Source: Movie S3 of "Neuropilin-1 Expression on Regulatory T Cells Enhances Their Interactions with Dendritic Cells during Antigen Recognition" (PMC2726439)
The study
The authors co-culture mouse T cells with immature dendritic cells grown from bone marrow, film their contacts, and compare regulatory T cells (CD4+CD25+) with naive helper T cells (CD4+CD25−).

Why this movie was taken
It is a genetic test of the role of antigen presentation. The dendritic cells come from MHC class II-deficient mice (H2-Ab1 deletion), so they lack the molecules that present peptide to CD4+ T cells; the T cells are freshly isolated regulatory T cells. No antigen was added. Single panel, transmitted-light differential interference contrast (DIC), no fluorescent marker; the authors tell the two cell types apart by size and morphology. The dark round objects are not identified. Imaging began about 5 min after the cells were put together, at 37 °C, one frame every 10 s for 20 min (120 frames), 40× objective. The view is a crop of a 6.6-fold larger analysed field. No clock or scale bar.

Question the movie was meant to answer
How do regulatory T cells contact dendritic cells that lack MHC class II, and how long does each contact last?

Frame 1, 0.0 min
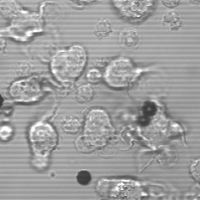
This co-culture pairs large dendritic cells, which probe their surroundings with actin-driven dendrites and veils, with small, motile regulatory T cells. Normally a crawling T cell scans a dendritic cell with its T-cell receptor: peptide on MHC class II triggers a stop signal and strengthens LFA-1 binding to ICAM-1, turning a brief touch into a lasting contact. Regulatory T cells are thought to have a receptor repertoire biased toward self, so self-peptide on MHC II could hold them even without added antigen. These dendritic cells lack MHC II, so any long contact must rest on something else, such as integrins, neuropilin-1 or CTLA-4 binding CD80/CD86.

About five minutes after mixing, the dendritic cells are attached and vary in shape: some are rounded with one tapering process, others spread with ruffled veils. Among them lie small rounded cells, probably the regulatory T cells, though the faint, granular ones could be poorly adherent or dying. One bright small cell sits between two dendritic cells, and a paler one lies just below the upper of the two. Both are close enough to touch, but one frame cannot separate adhesion from chance proximity. The dark spheres, two of them against a spread dendritic cell, remain unidentified.

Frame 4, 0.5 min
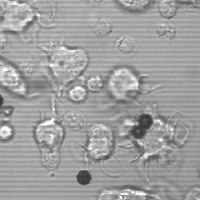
The dendritic cells are remodelling and shifting within tens of seconds, so they are more mobile than my "attached" suggested. The one with the tapering process retracts it, rounds up and puts out short fine projections. The lower-left cell's dendrite meets the lower tip of the upper dendritic cell, while the spread cell swings a rounded veil outward. Actin turnover probably drives this probing without MHC II. Several cells shift the same way while the isolated dark sphere stays put, so weak flow may add to crawling, but stage drift is unlikely.

The bright small cell, a likely regulatory T cell, comes up against the right-hand dendritic cell, then a gap opens by 0.5 min as that partner shifts away. This looks like a touch of some 10–20 s that did not hold, though one event says little about MHC II. The paler cell stays beneath the upper dendritic cell. The paired spheres travel with their dendritic cell, so they are probably bound or engulfed.

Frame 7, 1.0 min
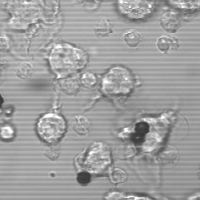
The dendritic cells keep reorganising their edges, now fast enough to bring new surfaces to their neighbours. The right-hand one moves toward the small cell beside it, withdraws its far-side dendrites and extends a forked process on its near, lower side. The spread cell withdraws its rounded veil and becomes angular, still carrying both spheres. The central cell advances until it meets the isolated sphere, veils on either side; uptake is not visible. These cells move in different directions, so active motility outweighs the flow I suggested.

Two likely regulatory T cells remain near the upper dendritic cell. The one beneath it, compact and refractile at 0.5 min, becomes broader and granular within 10 s, then settles against its lower edge. That fits adhesive spreading, though a focus shift could contribute. The other lies between the two dendritic cells, its gap to the right-hand one narrowing again, perhaps bridged by a fine projection. Thus close apposition can form or resume without MHC II; its duration is still unknown.

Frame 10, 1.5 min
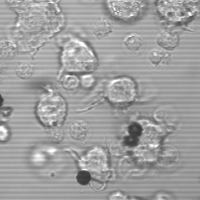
The upper dendritic cell now has both likely regulatory T cells against one side, so close apposition is being kept up without MHC II. The bright small cell switches partners. It moves up to the upper dendritic cell's lower edge within 10 s and stays there as that cell shifts and flattens its base over both small cells, while the gap to the right-hand dendritic cell widens. That second approach therefore did not last. The paler cell has been beside its dendritic cell since the start, about 1.5 min so far, although DIC shading at the border cannot prove membrane binding. It has become compact and refractile again, which weakens my reading of adhesive spreading; tilting or a focus change fits equally well.

The lower-left dendritic cell's process thins and straightens toward the upper one, then shortens to a stub as the body advances. This probably reflects actomyosin contraction and release of the tip. The spread cell trades its angular shape for ruffled veils.

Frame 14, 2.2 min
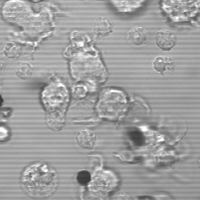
The upper dendritic cell keeps both likely regulatory T cells against its base and appears to carry them along, which strengthens the case for adhesion without MHC II. Its body shifts down and toward the right-hand dendritic cell while it raises looped ruffles on its far side. The two small cells move with it and draw together, as the isolated sphere stays put. The bright one now partly overlaps the dendritic cell's base, perhaps tucked under it. Contact has lasted about 2.2 min for the paler cell and about 1 min for the other. Integrin–ICAM-1 binding could hold them, but pushing by the dendritic cell is not excluded.

The flanking dendritic cells also close in, so the T cells may soon have several partners. The right-hand one tapers, then rounds up as it approaches; the lower-left one rises beside the paler cell, with a granular lobe behind it.

The lower central cell slides past its sphere without taking it, so that meeting was not firm binding. A blurred round cell comes into focus, probably settling.

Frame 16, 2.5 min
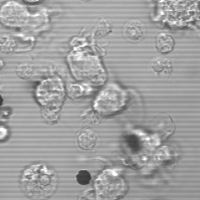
The right-hand dendritic cell now closes on the T-cell pair, so the cells form a compact cluster without MHC II. Within 20 s it moves up to the upper dendritic cell's lower corner and comes against the bright small cell, while its trailing process shortens to a frayed stub. The bright cell can therefore meet its former partner again without visibly leaving the upper one. It also emerges from beneath that cell's base, which weakens my idea that it was tucked under.

Both small cells shift toward the left-hand dendritic cell and line up side by side. Apposition to the upper cell has lasted about 2.5 min for the paler one and 1.3 min for the other. Adhesion may hold them, but crowding by three dendritic cells could also trap them.

The spread cell sweeps a veil outward and then partly withdraws it, and the lower central cell moves clear of its sphere. The round cell that had come into focus stays there, large and vacuolated, and shifts only slightly, so it has probably settled on the substrate. Its vacuoles would fit a phagocyte or a dying cell.

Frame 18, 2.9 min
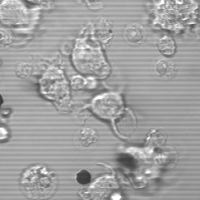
The right-hand dendritic cell breaks up the three-sided cluster, and the likely regulatory T cells stay with the other two. It is still close to the bright small cell at 2.7 min, but a gap has opened by 2.9 min, so this renewed touch lasted only some 20–40 s. A fine strand remains between it and the upper dendritic cell's lower corner, perhaps a retraction fibre.

The upper dendritic cell moves the opposite way and both small cells follow its base, now as two distinct rounded bodies. That weakens my idea that three-sided crowding trapped them and favours adhesion without MHC II, though the left-hand dendritic cell also rises and could be pushing the paler cell. Apposition has reached about 2.9 min for the paler cell and 1.7 min for the bright one.

The departing cell's faint, arc-edged veil narrows into separate dendrites, probably as actin reorganises. The lower one thickens and curves almost to the spread cell, beside a small granular cell. The spread cell is moving off with its dark spheres, so it is not clear whether the dendrite touches it.

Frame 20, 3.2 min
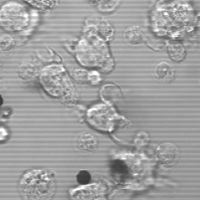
The right-hand dendritic cell is pulling its body away from the T-cell pair while its dendrites reach other neighbours. The strand I took for a retraction fibre opens into a looped veil near the bright small cell, so it was more likely a growing process; it does not clearly recapture that cell. The lower dendrite lengthens within 10 s to the edge of the spread cell, beside a small granular cell, then thins as its own body moves off. The side veil curls into a cup and collapses to a ruffled point, probably through actin turnover.

The bright likely regulatory T cell keeps to the upper dendritic cell's base as that cell backs away, now for about 2 min. The paler one stays close, about 3.2 min, but becomes faint and granular, through flattening or a focus change, so its contact is less certain. Both still favour adhesion without MHC II.

The lower central cell returns to its sphere without visible uptake.

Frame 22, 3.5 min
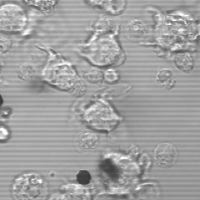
The upper dendritic cell keeps its small-cell partners while moving, which again favours adhesion without MHC II. It shifts toward the right, raises pointed ruffles on its far side, and both likely regulatory T cells travel with it. They move slightly farther than its body does, so active crawling or a push from the advancing left-hand dendritic cell may contribute. The bright one has stayed close for about 2.4 min. The paler one stays faint and granular, so flattening and a focus change both remain possible. It now lies nearer its sister T cell than the dendritic cell and may be held partly through her.

The right-hand dendritic cell gives up its reach on both sides. Its looped veil collapses to a strand, then flattens into low ruffles, and its lower dendrite breaks contact and withdraws within 20 s. That dendritic-cell meeting was therefore brief.

A small cell beneath the large upper-right dendritic cell shifts along with it, another possible contact. A granular one draws up to the spread cell.

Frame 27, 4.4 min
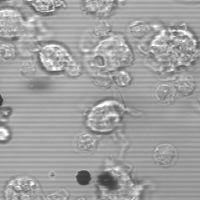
The upper dendritic cell keeps both likely regulatory T cells at its base as the left-hand dendritic cell retreats and rounds up, so a push from that neighbour cannot explain their continued association. The bright cell travels about as far as the upper cell, favouring adhesion without MHC II, and has stayed close for about 3.2 min. The paler one, at about 4.4 min, follows but still looks faint. The granular lobe meets it briefly, then leaves with the left-hand cell.

The upper cell also draws in its pointed ruffles, and a round compartment becomes clear near its left edge from about 4.0 min. This is probably a macropinosome, since immature dendritic cells gulp fluid constantly, but a surface fold is possible.

The right-hand dendritic cell re-extends its veil as a pointed flag, then folds it back within about 20–30 s.

The large upper-right dendritic cell loses its small cell, as a gap opens near 4.2 min, while another small cell comes close on its far side. Not every contact is held.

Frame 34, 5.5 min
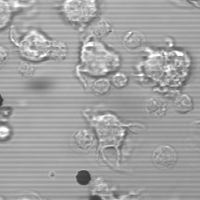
The upper dendritic cell now moves away from its small-cell partners, the first real strain on these contacts. Its body shifts left while the two likely regulatory T cells barely follow. The bright one is left at the trailing lower corner, where a thin gap seems to open by 5.4 min after just over 4 min of apposition. The paler one stays under the base, at about 5.5 min. Association without MHC II can therefore last minutes but looks loose, since dendritic-cell movement no longer carries the T cells fully.

The round compartment is gone by 4.5 min, so my macropinosome reading is weaker; a transient surface fold fits better. That cell raises a looped veil, folds it into a ridge by 5.2 min, then sends a process down beside the paler cell, perhaps renewing contact.

The right-hand dendritic cell spreads into several dendrites, two joined as an open loop, probably a veil with thick actin-rich edges. The large upper-right one advances with a ruffled fringe, but its small neighbours shift similarly, so local flow or towing is possible.

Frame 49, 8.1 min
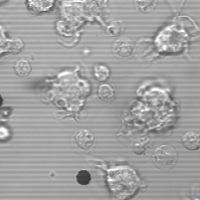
The upper dendritic cell finally separates from its two likely regulatory T cells, so these MHC II-independent contacts last minutes but do release. The gap I saw near 5.4 min did not end the contact: that cell moves back down, overlaps the paler T cell by 6.4–6.7 min and stays against the bright one. It then draws away on the far side and flattens, leaving both behind between 7.2 and 7.7 min. Apposition thus lasted about 7.5 min for the paler cell and 6 min, perhaps interrupted, for the bright one. The pair stay close together, so T cell–T cell adhesion is possible. Weak integrin binding without a stop signal would fit this release.

Two round compartments now appear in the flattened cell, probably macropinosomes, partly reviving that idea.

Elsewhere, the right-hand dendritic cell folds away its loop, leaves its granular neighbour and passes the isolated sphere without uptake. A dendritic cell further up reaches a small cell with a thin dendrite by about 6.9 min and still touches it at 8.1 min. The large one advances with small cells along its front, perhaps pushed.

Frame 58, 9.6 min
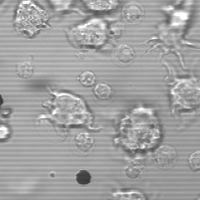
The likely regulatory T cells remain released from their dendritic cell, so an MHC II-independent contact can end after minutes without lasting recapture. Between 8.1 and about 9 min the formerly bright one moves roughly a cell width toward that dendritic cell, coming close to its upper projection near 8.6 min, while its sister barely shifts. Crawling or a pull by a fine process is therefore likelier than flow, but the dendritic cell backs away. The T cells stay near each other, so association between them remains possible. The dendritic cell turns to a granular small cell below, reaching its border with fine dendrites, while the round compartments fade.

The upper dendritic cell brings its body alongside the small cell it had reached by dendrite, so that association now lasts about 2.7 min.

The large cell withdraws its pointed tail and rounds up, probably through actomyosin contraction. One small cell shifts ahead of it, but a fainter neighbour stays put, favouring local pushing or adhesion over flow. The lower dendritic cell probes the sphere and leaves without uptake.

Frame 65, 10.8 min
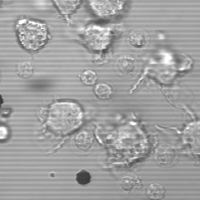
The two released T cells stay side by side and free of dendritic cells, now for about 3 min, so the earlier association has not reformed without MHC II. Their persistent pairing favours T cell–T cell adhesion, though low motility is possible.

Their former dendritic cell draws in its dendrites, rounds up, and extends one fine straight process. The granular small cell stays at its border for at least 1.2 min. A larger dendritic cell moves in from the other side and curves a veil toward it by 10.4 min, so it may gain a second partner.

Two right-hand dendritic cells move apart, their shared dendrites thinning to a long strand, probably a membrane tether. The upper one withdraws a dendrite by 10.1 min, then rebuilds a longer one toward the T-cell pair without reaching it.

The upper central dendritic cell contracts but keeps its small cell at its flank, recognisable by a dark spot. That association has now lasted almost 4 min without MHC II, although this small cell hardly moves and the dendritic cell may simply be resting against it. A loose cell drifts into focus below, probably settling.

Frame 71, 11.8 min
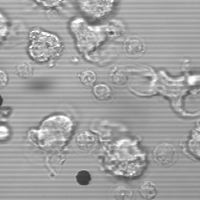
The right-hand dendritic cell turns its probing toward a faint, granular small cell, while the two released T cells stay paired and unclaimed, now for about 4 min. Its straight dendrite had pointed at that pair without reaching it. Around 11.1 min a thin strand briefly links this cell to the upper central dendritic cell, passing over the small cell, and is lost by 11.4 min. The dendritic cell then grows two prongs that open like a claw, with a thin veil between them by 11.8 min, and the upper one reaches the small cell. Rapid actin growth at the prongs probably builds the veil. Such contact needs no MHC II, but the partner's identity and any adhesion are uncertain.

The upper central dendritic cell meanwhile spreads partly over the dark-spotted small cell at its flank, taking that association to about 5 min.

The right-hand cell loses the tether to its lower neighbour as it stretches and loops its rear dendrites.

Below, the granular small cell appears to change partners: the left-hand dendritic cell backs away after about 2 min, while the larger one keeps a veil against it even as its body retreats. The left-hand cell's straight process becomes a looped veil.

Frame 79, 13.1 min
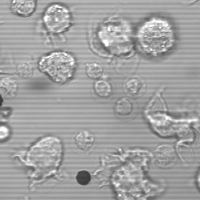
Most dendritic cells slide past their small-cell partners, so several contacts without MHC II again prove brief. The right-hand cell's claw opens: its upper prong swings free by 11.9 min, and by 12.6 min a gap separates the body from the faint cell. The prong later gives way to a pointed veil, again probably by actin turnover. The larger lower cell also leaves its granular partner. The upper central dendritic cell is the exception. It brushes one small cell with its veil around 12.3–12.6 min and parts from it by 12.9 min, but its body still lies over the dark-spotted one, now after about 6 min. That small cell has not moved, so overlap need not mean adhesion.

Nearly all dendritic cells move downward, and two loose small cells jump the same way between 12.6 and 12.9 min, so flow now looks important. I probably credited active motility too much, and some releases may be partly flow-driven.

The released T cells resist this drift, and one shifts against it. They are probably anchored to the substrate, so their pairing need not mean mutual adhesion.

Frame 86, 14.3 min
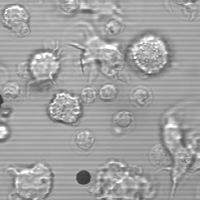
The upper central dendritic cell ends one of the longest associations here as another forms elsewhere, both without MHC II. Its body moves off the stationary dark-spotted small cell by 13.9 min, about 7 min after its dendrite first reached it. Because that small cell stayed in place throughout, the dendritic cell made and broke the contact by its own movement or by drift; how much adhesion was involved is unknown.

As the granular upper-left dendritic cell travels down, it comes against one of two adjacent small cells, apparently the released T-cell pair. They stay apposed from about 13.4 min, while the other small cell barely shifts. Adhesion could have drawn the first cell along, but pushing or flow would look similar. The ruffled upper central cell also extends a looped veil toward the pair, brings it close by 13.8–13.9 min, then withdraws it without a clear touch.

Most dendritic cells still drift down, but the large round one jumps up at 14.1 min and returns, so steady uniform flow cannot explain everything. The right-hand dendritic cell trades its pointed veil for an upright spindle beside a faint small cell, probably through actomyosin-driven repolarisation.

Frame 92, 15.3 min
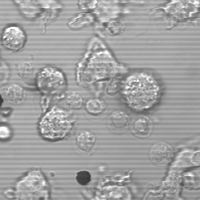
The central dendritic cell turns its spiky dendrites into a broad, looped veil, probably by actin remodelling, and sweeps it down to the T-cell pair by 14.6-14.8 min. It then folds the veil into a triangular edge by 15.3 min without clearly keeping either cell. Both T cells jump sideways together by more than half a cell diameter at 14.8 min while nearby cells move less, reviving my idea of mutual adhesion, although a local tug or push could move both. The granular dendritic cell keeps sliding down; a narrow gap now separates it from the nearer T cell, so that apposition probably lasted under two minutes.

The left dendritic cell withdraws its spikes and sends a looped process to the granular one.

Between 15.1 and 15.3 min, the large round cell and a separate small cell drop by the same distance while nearby small cells stay. Flow moving weakly attached cells explains this better than the crawling or pushing I suggested earlier.

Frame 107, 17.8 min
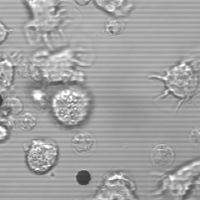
The T-cell pair now moves with its dendritic neighbours, which weakens my idea that these cells are anchored. Between 16.1 and 16.5 min both shift to the left by about a cell diameter, and the refractile one lies close to the left-hand dendritic cell. By 17.8 min two small cells, probably the same pair, are further along with a gap to that cell, so they hold no clear MHC II-independent contact.

The small cell that had dropped with the large round cell turns bright and refractile at 15.6–15.8 min, probably as it rounds up or lifts off the substrate. From about 16.8 min it stays close against that large cell as both move, so it may be bound to it or merely swept along. The central dendritic cell travels the same way, while three other small cells and the isolated sphere barely move. Flow on weakly attached cells probably dominates, though towing is possible.

The central cell sweeps a veil just above the pair and by 16.1 min reaches the left-hand dendritic cell with thin strands. It retracts by 16.5 min, rounds up, then rebuilds ruffles and spikes, probably through actomyosin contraction and renewed actin growth. It remains beside the large round cell throughout. A spiky dendritic cell meanwhile descends on the right without visible partners.

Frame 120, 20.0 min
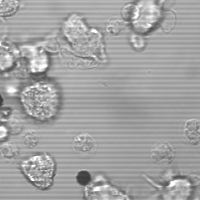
The recording ends with a dendritic cell keeping and gaining small-cell neighbours, so close apposition still forms without MHC II about 25 min after mixing. The upper-right dendritic cell descends among small cells, brushes the stationary dark-spotted one around 18.0–18.5 min and rounds up by 20.0 min. One small cell overlaps its flank and has travelled with it since about 18.8 min; a bright one comes into view beneath it only near 19.5–19.8 min and a faint one sits opposite. Adhesion is unproven, and the cut-off leaves their full duration unknown.

The refractile small cell stays against the large round cell until at least 19.2 min, some 2.4 min in all, and is still nearby at the end. The probable earlier T-cell pair stays loosely grouped with a third small cell and drifts down, without a clear dendritic-cell hold. Two solitary small cells barely move, even as the lower-right dendritic cell sweeps an arched veil beside one around 18.8–19.3 min, then withdraws it.

The central dendritic cell contracts into a compact body beside the large round cell. Its upper neighbour exchanges spikes for a broad, thin veil and meets it through strands by 19.7 min, probably through actin remodelling. Overall, these contacts range from seconds to about 7.5 min, so MHC II is not required for touching; whether it prolongs contact needs MHC II-positive controls.

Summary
Dendritic cells made most of the encounters here, sweeping dendrites and veils, probably actin-driven, past small rounded cells that rarely seemed to crawl. Without MHC II they cannot present peptide to the CD4+ T cells' receptors, so any adhesion must rest on other molecules, perhaps LFA-1 and ICAM-1.

One long association involved a dendritic cell and two likely regulatory T cells. One lay beside it from the start and the other joined at about 1.2 min. They followed its base through several shifts, including when a neighbour no longer pushed them (4.4 min). The dendritic cell partly slid off them at 5.4 min, came back, and left both between 7.2 and 7.7 min. The T cells stayed near each other until at least about 16 min.

A second dendritic cell reached a stationary, dark-spotted small cell by about 6.9 min, lay beside and then over it, and moved off by 13.9 min. Most other touches lasted from 10–40 s to about 2.5 min. Dendritic cells tended to slide the same way from early on, most strongly around 12–15 min, then sideways around 16 min, while the isolated sphere stayed fixed. Drift may therefore have caused some meetings and partings. Small cells still gathered around a dendritic cell at 20 min.

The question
The movie answers this partly. Likely regulatory T cells come close to dendritic cells lacking MHC II, and most associations are brief or loose, although a few last 6–7.5 min. The paler cell stayed about 7.5 min and the bright one about 6 min, possibly interrupted near 5.4 min (frames at 0.0, 2.5 and 5.5 min, with release by 8.1 min); the dark-spotted cell's association lasted about 7 min. The paler cell's true duration could be longer, because its contact began before filming; contacts at 20.0 min are cut short. DIC cannot prove membrane binding or cell identity.

In the companion recording of regulatory T cells with untreated dendritic cells (Movie S2), two small cells stay against one dendritic cell for the whole 20 min. That fits MHC II prolonging contact. However, those dendritic cells hardly move from frame to frame, whereas these typically shift by about a quarter of a small cell's diameter every 10 s. Loss of MHC II and loose, drifting dendritic cells could both shorten contacts, and one crop of each cannot separate them.

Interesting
1. Several granular small cells, including one seen from 2.5 to 20.0 min and the dark-spotted one, barely move while dendritic cells pass. They may be substrate-bound, resting or dying, leaving dendritic cells to control encounter rate and duration. The immobility is clear; its cause and the cells' identity are not. Label the regulatory T cells, add a viability dye and compare substrates coated with ICAM-1.

2. The released T cells stay together from about 7.7 to at least 16 min and sometimes move together. T cell–T cell adhesion is possible (low to moderate confidence), but shared substrate binding or flow could also explain it. Block LFA-1 and apply controlled flow to labelled cells.

3. Dendritic cells repeatedly meet the isolated dark sphere without visible uptake, whereas two other spheres travel with a spread dendritic cell early on. Similar spheres appear on or in dendritic cells in companion movies; they may be magnetic beads left from cell isolation (a guess). The isolated one may be stuck to the substrate, or its surface may differ. Its fixed position is certain, the explanation a guess. Identify the spheres, then compare uptake of loose and immobilised ones with a membrane dye.

